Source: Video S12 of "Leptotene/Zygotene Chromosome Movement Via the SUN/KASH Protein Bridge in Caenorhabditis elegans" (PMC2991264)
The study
The authors film the inner nuclear envelope protein matefin/SUN-1, tagged with GFP, in germline nuclei of live adult C. elegans hermaphrodites in early meiotic prophase, and compare wild type with meiotic mutants.

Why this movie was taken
It is the non-irradiated him-19(jf6) case, from 2-day-old hermaphrodites; a separate movie shows irradiated him-19(jf6) worms. HIM-19 is a meiotic regulator, and defects in its mutant worsen with age. The only signal is SUN-1::GFP, shown in grey; bright SUN-1 aggregates are taken to mark places where chromosome ends attach to the nuclear envelope. Chromatin is not stained. Three panels lie side by side; in sister movies these are three enlarged independent nuclei, but this caption does not say so. Frames are maximum projections of optical sections 1 µm apart. Stacks were taken every 5 s for 15 min; the file has 90 frames and no clock, so its real frame interval is unsure. Scale bar 2 µm.

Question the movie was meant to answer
How is SUN-1::GFP distributed in these mutant nuclei, and how, if at all, does this change over time?

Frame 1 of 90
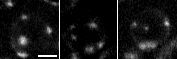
In early meiotic prophase, each germline nucleus has to pair its homologous chromosomes, and it does so by gripping chromosome ends through the nuclear envelope. SUN-1 spans the inner membrane and binds the KASH protein ZYG-12 in the outer one, which connects to dynein and microtubules in the cytoplasm. In wild type, other work shows SUN-1 gathering into aggregates where chromosome pairing centers attach; these travel along the envelope, merge and split, helping homologs meet and test each other. The movie asks whether nuclei lacking normal HIM-19 function still build and move these aggregates.

At the start, the mutant nuclei have clearly concentrated SUN-1 at a few sites, so aggregate formation is not abolished. Each nucleus, roughly 3–4 µm across, carries about three to five resolvable aggregates over a faint envelope signal. They are unequal: the right nucleus has an elongated, two-lobed patch alongside much smaller foci, probably several attachment sites clustered or merging. The aggregates are also spread around the envelope rather than gathered at one pole. Those appearing inside the outline probably sit on the upper or lower envelope, flattened by projection. With chromatin unstained, neither the number of chromosome ends per aggregate nor pairing can be read, and one frame cannot show mobility.

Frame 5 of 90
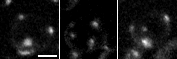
The attachment sites are mobile in these mutant nuclei, and SUN-1 is being reorganised within tens of seconds. In the right nucleus the elongated, two-lobed patch draws together into one compact, brighter aggregate by about frame 3 and stays compact. This supports the earlier idea of neighbouring attachment sites coalescing, although two sites overlapping in projection would look similar.

The opposite happens in the middle nucleus, where two neighbouring aggregates move apart and one dims. In the left nucleus the large aggregate shifts about half a micrometre while another spreads into a crescent along the envelope, so SUN-1 probably redistributes within the membrane there.

Aggregates in one nucleus move in different directions, so drift or rotation of the whole nucleus cannot explain everything. Dynein pulling through ZYG-12 is the likely force, as in wild type, but neither is imaged. Loss of normal HIM-19 function has therefore not frozen these sites; whether they exchange as often as in wild type cannot yet be judged.

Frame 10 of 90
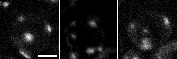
Individual attachment sites in these mutant nuclei move in bursts while their neighbours barely shift, which suggests intermittent pulling at separate sites. In the middle nucleus, the lower aggregate hardly advances until frame 7, then travels roughly 1 µm in two frames and slows. It ends closer to a second focus, but the two stay resolved, so this is an approach and not a fusion; that focus might even belong to an adjacent nucleus. The upper aggregate moves only about 0.3 µm, so nuclear rotation is an unlikely explanation.

The left nucleus shows that SUN-1 probably forms flat patches in the membrane: the crescent stays thin at the rim, seen edge-on, while the large aggregate shifting about half a micrometre inward looks round, as if seen face-on.

In the right nucleus, the merged patch becomes broader and dimmer, so the earlier compaction did not last. SUN-1 may be dispersing within the envelope, or the patch may be tilting or leaving focus; no distinct sites separate from it.

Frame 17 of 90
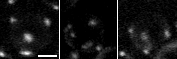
The right nucleus now redistributes its clustered SUN-1: the broad patch stretches into a band across the envelope by frames 12–13, and by frame 17 two foci remain about 1.6 µm apart. This favours real dispersal and splitting over the defocus suggested earlier, although a small pre-existing focus may contribute to the inner one. Attachment sites that had coalesced have thus probably separated again, as also happens in wild type.

Movement along the envelope is bursty and reversible. In the same nucleus, the aggregate on the opposite rim barely shifts until frame 13, then slides over 1 µm by frame 15 and partly backtracks. In the left nucleus, one small aggregate swings outward, returns and moves out again while the large one makes a slower, shorter excursion, as if opposing pulls alternate at each site; the forces are not imaged.

In the middle nucleus, the lower aggregate moves inward, stretching and dimming, so its earlier approach led to no lasting fusion.

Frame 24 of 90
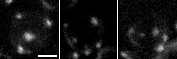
The right nucleus now completes a cycle of coalescence and separation, showing that attachment sites in this mutant can still come together and part within a few frames. By frame 21 most of the dispersed SUN-1 gathers into one large, bright patch near the lower envelope, leaving only a faint inner focus. The patch stretches at frame 23, and by frame 24 two aggregates lie about 1.7 µm apart. The abrupt separation suggests that opposing pulls overcame a weak or temporary association, though overlap in projection could contribute; pairing remains unreadable. The aggregate on the adjacent rim moves far less, arguing against whole-nucleus rotation.

In the left nucleus, SUN-1 in the lower crescent concentrates toward one end, leaving a dim tail, while the large central aggregate stays nearly still. Membrane patches thus reshape independently. In the middle nucleus, two small foci on one side separate along the envelope, then the lower partly returns, another reversible excursion.

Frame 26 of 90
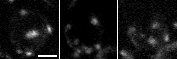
The left nucleus now splits its lower SUN-1 patch, probably because attachment sites sharing one membrane patch are being pulled apart. SUN-1 spreads along the lower rim at frame 25, and by frame 26 two foci about 1 µm apart replace the bar, the brighter one where the dim tail had been. The large central aggregate, nearly still before, jumps roughly 0.7 µm, then backtracks about half that distance and elongates, as if stretched by competing pulls. The upper and side aggregates slide further along the rim without reversing, so neither a shift nor a simple in-plane rotation of the whole nucleus fits.

In the right nucleus, the two aggregates that parted stay resolved and set off together: the lower one runs inward by more than 1 µm over the two frames, while the upper one covers about 0.7 µm, mostly by frame 25. Their gap briefly widens to about 2 µm, then narrows, and the aggregate on the adjacent rim hardly moves. In the middle nucleus, the right-hand lower focus briefly approaches its neighbour and retreats without fusing, while the upper aggregate holds still.

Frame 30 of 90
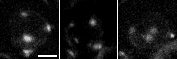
SUN-1 patches that had just parted now come back together, so attachment sites in these mutant nuclei keep switching between separation and association. In the left nucleus, the lower split lasts only briefly: the smaller focus fades as it meets the brighter one, and by frame 28 they form a single patch, which later spreads along the rim. The large central aggregate edges about 0.4 µm toward the side aggregate until frame 28, then reverses and runs almost 1 µm in two frames. It is elongated along this path and becomes round at the end, as if one of two opposing pulls let go.

In the middle nucleus, two lower aggregates over 1 µm apart close quickly after frame 28 into one two-lobed patch; fusion, simple contact and overlap in projection cannot yet be told apart.

In the right nucleus, the separated pair draws back to about 0.9 µm, with the lower one stretching, dimming and recompacting, but stays resolved. The rim aggregate moves about 0.6 µm outward, away from them, again suggesting independent pulling.

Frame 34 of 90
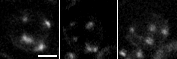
Attachment sites that meet in these mutant nuclei mostly fail to stay together, and one apparently single aggregate shows two parts. In the middle nucleus, the lower patch that formed by frame 30 separates at frame 31 into foci about 1.1 µm apart, which close, blur into one band and are two-lobed again at frame 34. That favours transient contact or overlap over stable fusion. The upper aggregate, compact until now, resolves into two lobes at frame 32 and draws together again, so it probably holds more than one site.

In the left nucleus, the lower patch accelerates along the rim, covering about 1.5 µm. It trails a dim tail at frame 33, as if pulled from its leading end, while the central aggregate scarcely advances but elongates.

In the right nucleus, the pair touches, then parts to about 1.4 µm at frame 34, and the rim aggregate reverses almost 1 µm inward. A focus appearing below may belong to a neighbouring nucleus.

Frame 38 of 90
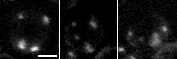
Attachment sites meet again in the right and middle nuclei, while two in the left nucleus now move in step. In the right nucleus, the inner pair stays over 1 µm apart until frame 36, then abruptly becomes one patch, broad and dim by frame 38. SUN-1 may be pooling over a wider area of membrane, but two patches partly overlapping in projection would also fit; the rim aggregate barely moves.

In the left nucleus, the lower patch reverses along the rim and becomes compact and bright where its dim tail had been, so a pull from the tail side probably took over. The large aggregate, after edging toward it, retreats the same way after frame 36, both covering nearly 1 µm. They may share a pull or be linked. The side aggregate hardly moves, and the upper one swings inward and back out, so simple in-plane rotation does not fit.

In the middle nucleus, the lower foci part at frame 35 and form one patch by frame 38; the upper aggregate stretches and then recompacts.

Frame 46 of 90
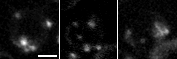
Three previously separate attachment sites now gather into one extensive SUN-1 patch in the right nucleus, the widest association so far there. The broad inner patch recompacts by frame 39, then reaches the rim aggregate and shows two parts at frame 43, so its sites probably never fully merged at frame 38. By frame 45 one focus lies over 1 µm away along the envelope while the rest form a bar. At frame 46 all join in a fan about 1.5 µm across with brighter strands, probably clustered sites rather than a uniform pool, although overlap in projection contributes and identities are uncertain.

In the left nucleus, the lower patch sheds a dim focus by frame 41. The large aggregate, not this pair, makes the main approach: at frame 44 it jumps about 0.6 µm toward the rim, compacts to its brightest and nearly covers the dim focus. It then backs off by about 0.5 µm, so by frame 46 the three form a connected chain with the dim focus again visible. The upper aggregate swings along the rim and partly returns, independently of them.

In the middle nucleus, the lower patch separates steadily from frame 43, reaching about 1.2 µm, another reversible contact, while the upper aggregate stays nearly still.

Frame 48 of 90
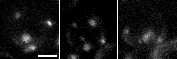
The three-site gathering in the right nucleus breaks apart almost at once, which supports the idea that the fan was a temporary cluster of distinct attachment sites and not one fused patch. By frame 47 SUN-1 occupies two foci about 1.4 µm apart with a dim bridge between them, as if membrane-bound material were being drawn out. By frame 48 the bridge has faded and the outer focus has slid about 1 µm along the rim. The larger, inner patch probably still holds more than one site, and the aggregate on the opposite rim hardly moves.

In the left nucleus, the chain breaks too: the large aggregate moves about 0.5 µm inward and broadens, while the dim shed focus and its parent close up into one bar. Partners are thus regrouping, one contact lost as another re-forms.

In the middle nucleus, the outer lower focus jumps about 0.7 µm along the rim and then slows, widening the separation to about 1.8 µm, while its former partner and the upper aggregate barely shift.

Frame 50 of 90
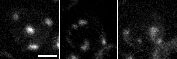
Long-range runs now switch to attachment sites that had been resting, which supports intermittent pulling at each site. In the middle nucleus, the upper aggregate, nearly still for many frames, slides about 1 µm along the rim and speeds up after frame 49. It stretches along its path, halving its distance to a small, stationary focus to about 1 µm without touching it. Below, a dim inner focus joins the large lower patch, which is two-lobed at frame 50, so contact is likelier than full fusion.

In the left nucleus, the large aggregate also accelerates, running about 1 µm away from the lower pair and ending compact and brighter, probably as SUN-1 packs together or the patch tilts. The lower pair, resolved about 0.5 µm apart at frame 49, again forms a bar but hardly travels, so any link between it and the large aggregate has not held them together.

In the right nucleus, the inner patch moves about 0.8 µm in one frame, then slows, leaving a small focus behind. A dim bridge again joins it to the outer focus.

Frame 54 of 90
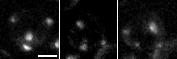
Attachment sites in the middle nucleus make their longest-held contact with a new partner so far. The upper aggregate meets the small focus it was approaching within one frame, and SUN-1 stays in one patch through frame 54. The patch becomes lopsided with a brighter end by then, so both sites may persist side by side, or overlap in projection, instead of fusing.

In the left nucleus, the large aggregate reverses its last run: it jumps about 0.5 µm back toward the lower patch in one frame, stretched and dim, then pauses and recompacts. The lower patch tightens, spreads along the rim and resolves into two foci at frame 53. By frame 54 SUN-1 forms a single bright crescent where the leading focus had been, as if the trailing site caught up. The two patches remain separate.

In the right nucleus, the bridge vanishes and the inner patch compacts and brightens as its distance from the dim outer focus grows from about 1.1 to 2 µm. The aggregate on the opposite rim hardly moves, again arguing for independent pulling.

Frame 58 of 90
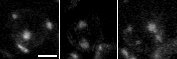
Attachment sites regroup again, but in the left nucleus part of the motion may now be shared. At frame 55 its upper, side and lower aggregates all move about 0.4–0.6 µm around the rim in the same sense while the large, near-central one hardly shifts. A brief in-plane rotation of the nucleus would fit this step, and the partial backtracking of both the side and upper aggregates at frame 57 could be a partial return. Rotation cannot explain the lower crescent, which resolves into two foci and then stretches into a thin bar along the rim, so its apparent fusion did not last.

In the middle nucleus, the upper contact persists, but two lobes at frame 57 support paired sites over complete fusion. Below, the dim inner focus, separate until frame 56, joins the larger patch.

In the right nucleus, the outer focus runs back after frame 56, narrowing its gap with the inner patch from about 2 to 1.3 µm. A dim bridge reappears as that patch broadens and dims, suggesting SUN-1 spreads between them, though overlap in projection is possible.

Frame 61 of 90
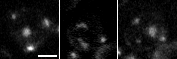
An attachment site that had long been resting in the right nucleus now makes a run, extending the pattern of intermittent pulling. Its opposite-rim aggregate holds still at frame 59, jumps almost 1 µm along the envelope by frame 60 and then slows, while the small focus nearby stays put. The inner patch and outer focus close from about 1.3 to 0.9 µm, then part again without fusing.

In the left nucleus, the lower bar lengthens, then SUN-1 gathers at its leading end, trailing a dim tail at frame 60 and becoming one compact, very bright aggregate by frame 61. A trailing site catching up would fit, although a patch turning edge-on would also brighten. The side aggregate slides about 0.4 µm in the same rotational sense, and the large one shifts by a similar distance away from the lower patch. The upper one hardly moves, weakening the case for continued nuclear rotation.

In the middle nucleus, the dim inner focus splits off again to about 1.1 µm and re-forms a bar, while the upper patch spreads into an arc, as if its paired sites are being stretched apart.

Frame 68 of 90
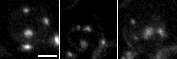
An attachment-site contact that had outlasted the others now comes apart in the middle nucleus, so even longer associations seem reversible in this mutant. The upper patch narrows at frame 62, stretches into an arc, and by frame 67 resolves into a small focus and a larger, lobed aggregate about 1 µm apart. This supports paired sites sharing a patch over complete fusion, although which chromosome ends they hold is unknown. The lower patch, a bar before, rounds up.

In the left nucleus, the upper aggregate makes a burst along the rim, covering about 1 µm between frames 63 and 65, then partly pauses. The side and large aggregates hardly move, so continued whole-nucleus rotation does not explain this run. The intense aggregate entering beside it probably belongs to a neighbouring nucleus.

In the right nucleus, the outer focus rests until frame 66, then jumps about 0.7 µm in one frame and stops. It passes alongside the inner patch without merging, as if briefly pulled.

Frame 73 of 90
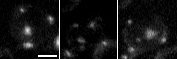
The middle nucleus now carries the separation of its upper pair further and pulls a second patch apart, so in this mutant no grouping there has proved lasting so far. The upper partners, about 1 µm apart at first, drift apart gradually after frame 69 to about 1.8 µm. The larger one loses its lobes and compacts, then dims and spreads by frame 73. The rounded lower patch splits more abruptly at frame 69: the brighter focus moves nearly 1 µm from a dim one that stays behind, so the patch probably held two sites.

In the right nucleus, the outer focus stretches along the rim at frame 70, as if pulled from its leading end, and becomes compact about 1 µm from its start. The inner patch reaches toward it at frame 71, then withdraws, a possible brief contact.

In the left nucleus, the large and lower aggregates hardly travel. The upper swings back and forth along the rim by about half a micrometre, reversing twice, while the side one edges away from it, which rotation alone would not produce.

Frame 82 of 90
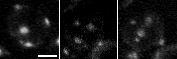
The right nucleus now pulls its large inner SUN-1 patch into two, supporting the earlier inference that this patch held several attachment sites. SUN-1 first spreads into a dim bar almost 2 µm long by frame 76, and brighter parts emerge at frame 77. The band then turns and moves about 1 µm toward the small opposite-rim aggregate by frame 79. Two foci stand apart by frame 81 and reach about 1.6 µm at frame 82, probably through opposing pulls. The lower one ends beside a small focus that has hardly moved, without merging.

In the middle nucleus, the upper partners approach to about 1 µm by frame 79, then retreat to 1.5 µm, so their separation is not one-way.

In the left nucleus, the lower patch stretches along the rim, gathers by frame 79, then shows a dim second focus again. The large and side aggregates drift about 0.4 µm together, possibly a slow nuclear shift, while the upper one swings independently.

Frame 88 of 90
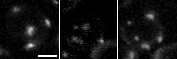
The right nucleus now carries the two foci split from its large SUN-1 patch to nearly opposite rims, widening their gap from about 1.6 to 3 µm. The upper reaches its new place by frame 83, then stretches along the rim at frame 87. The lower keeps going for almost 1.5 µm, passing a small, stationary focus without capturing it, so proximity alone does not make sites join. Their opposite directions favour separate pulls over nuclear rotation.

In the left nucleus, the large aggregate runs about 0.9 µm toward the lower rim by frame 84 while staying compact. It then elongates, and a dim bridge reaches the lower patch at frame 86, but the contact lasts only briefly: by frame 87 the two are apart again. Two lobes at frame 88 suggest it may hold more than one site. The lower patch's dim companion is absorbed, or overlapped, by then.

In the middle nucleus, the upper partners, steady until frame 86, close again to about 1.1 µm, and the lower patch stretches.

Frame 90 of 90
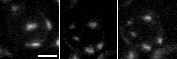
The attachment sites in the mutant nuclei are still mobile and reversible at the end. In the left nucleus, the large aggregate retreats about 0.4 µm from the lower patch, stretching across its path. SUN-1 in that patch shifts along the rim and leaves a dim tail, so its apparent merger with the companion may have been overlap. These sites contacted each other at frame 86 yet now lie almost 2 µm apart.

In the right nucleus, the small focus that had stayed still moves about 0.5 µm away from the lower aggregate after frame 89, while the others shift less; resting sites have thus not lost mobility.

In the middle nucleus, the upper partners edge closer by frame 89. Its sudden rearrangement at frame 90 should not be read as movement: the neighbouring envelopes change too, and the pattern returns to that of this same nucleus at the very start, so the sequence has probably wrapped round.

Overall, these him-19 nuclei form, move and regroup SUN-1 aggregates throughout, but pairing and any difference from wild type remain unmeasured here.

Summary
In early meiotic prophase, SUN-1 and its outer-membrane partner ZYG-12 link chromosome ends to cytoplasmic dynein, helping homologs find each other. In these him-19 nuclei, SUN-1 stays concentrated in about three to five resolvable aggregates that move along the envelope throughout. Times are frame numbers, because the interval is uncertain.

In the right nucleus, SUN-1 compacts by frame 3, disperses by 17, regathers by 21 and parts by 24. Three aggregates gather at frame 46 but separate by 48; another patch splits by 81, its parts reaching nearly opposite rims by 88. The left nucleus splits its lower patch at frame 26 and re-forms it by 28; its large aggregate makes repeated reversing runs, dipping onto a lower focus at frame 44. In the middle nucleus, an upper contact formed after frame 50 opens by 67. Its frame 90 returns to its own starting pattern and is excluded.

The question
The movie answers this partly. SUN-1 distribution is clear: discrete, unequal aggregates over a faint envelope signal, present from frame 1 to the end and not gathered at one pole. Wild-type nuclei at this stage typically carry two to four large aggregates (PMC3649994), so number alone is not strikingly abnormal. The aggregates also change clearly, moving, stretching, joining and separating (right nucleus, frames 21–24, 46–48 and 76–88; left, 26–28; middle, 50–67). Neither the aggregates nor their mobility is lost, and no steady trend toward one large patch or complete dispersal appears. Aggregates dim somewhat late in the middle and right nuclei, where bleaching or focus could contribute.

Projection leaves some contacts indistinguishable from overlap. In the companion movie of rescued, otherwise wild-type SUN-1::GFP, aggregates also split and regroup, with similar or slightly longer shifts per frame. With three nuclei each and unverified intervals, this cannot show whether him-19 movement is normal or reduced. Pairing is not visible.

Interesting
1. Large patches repeatedly resolve into separate foci (right, frames 46–48; middle, 67). They may be temporary clusters of attachment sites whose partners fail to stay joined; wild-type aggregates also fuse and separate (PMC3591285), so this alone is not a defect. I am fairly confident they separate, but unsure what they hold. Co-imaging tagged pairing-center proteins such as HIM-8 and ZIM-3 in three dimensions, with wild type alongside, would show whether homologous or unrelated ends meet.

2. Runs are intermittent and differ between neighbours: the middle nucleus's upper aggregate stays almost still from about frame 40 to 48, while a lower focus jumps 0.7 µm, then itself runs about 1 µm by frame 50. Sites may engage dynein at different times. I am confident of the uneven motion, less so of its cause. Tracking aggregates with labelled ZYG-12 and dynein, then depleting dynein, would test this.

3. Patches stretch into bars with dim tails or bridges (left, frames 33 and 60; right, 47). SUN-1 may form deformable membrane assemblies that flow under tension. This is tentative, since tilt and overlap can mimic it. Photobleaching half a patch with faster volumetric imaging would test it.

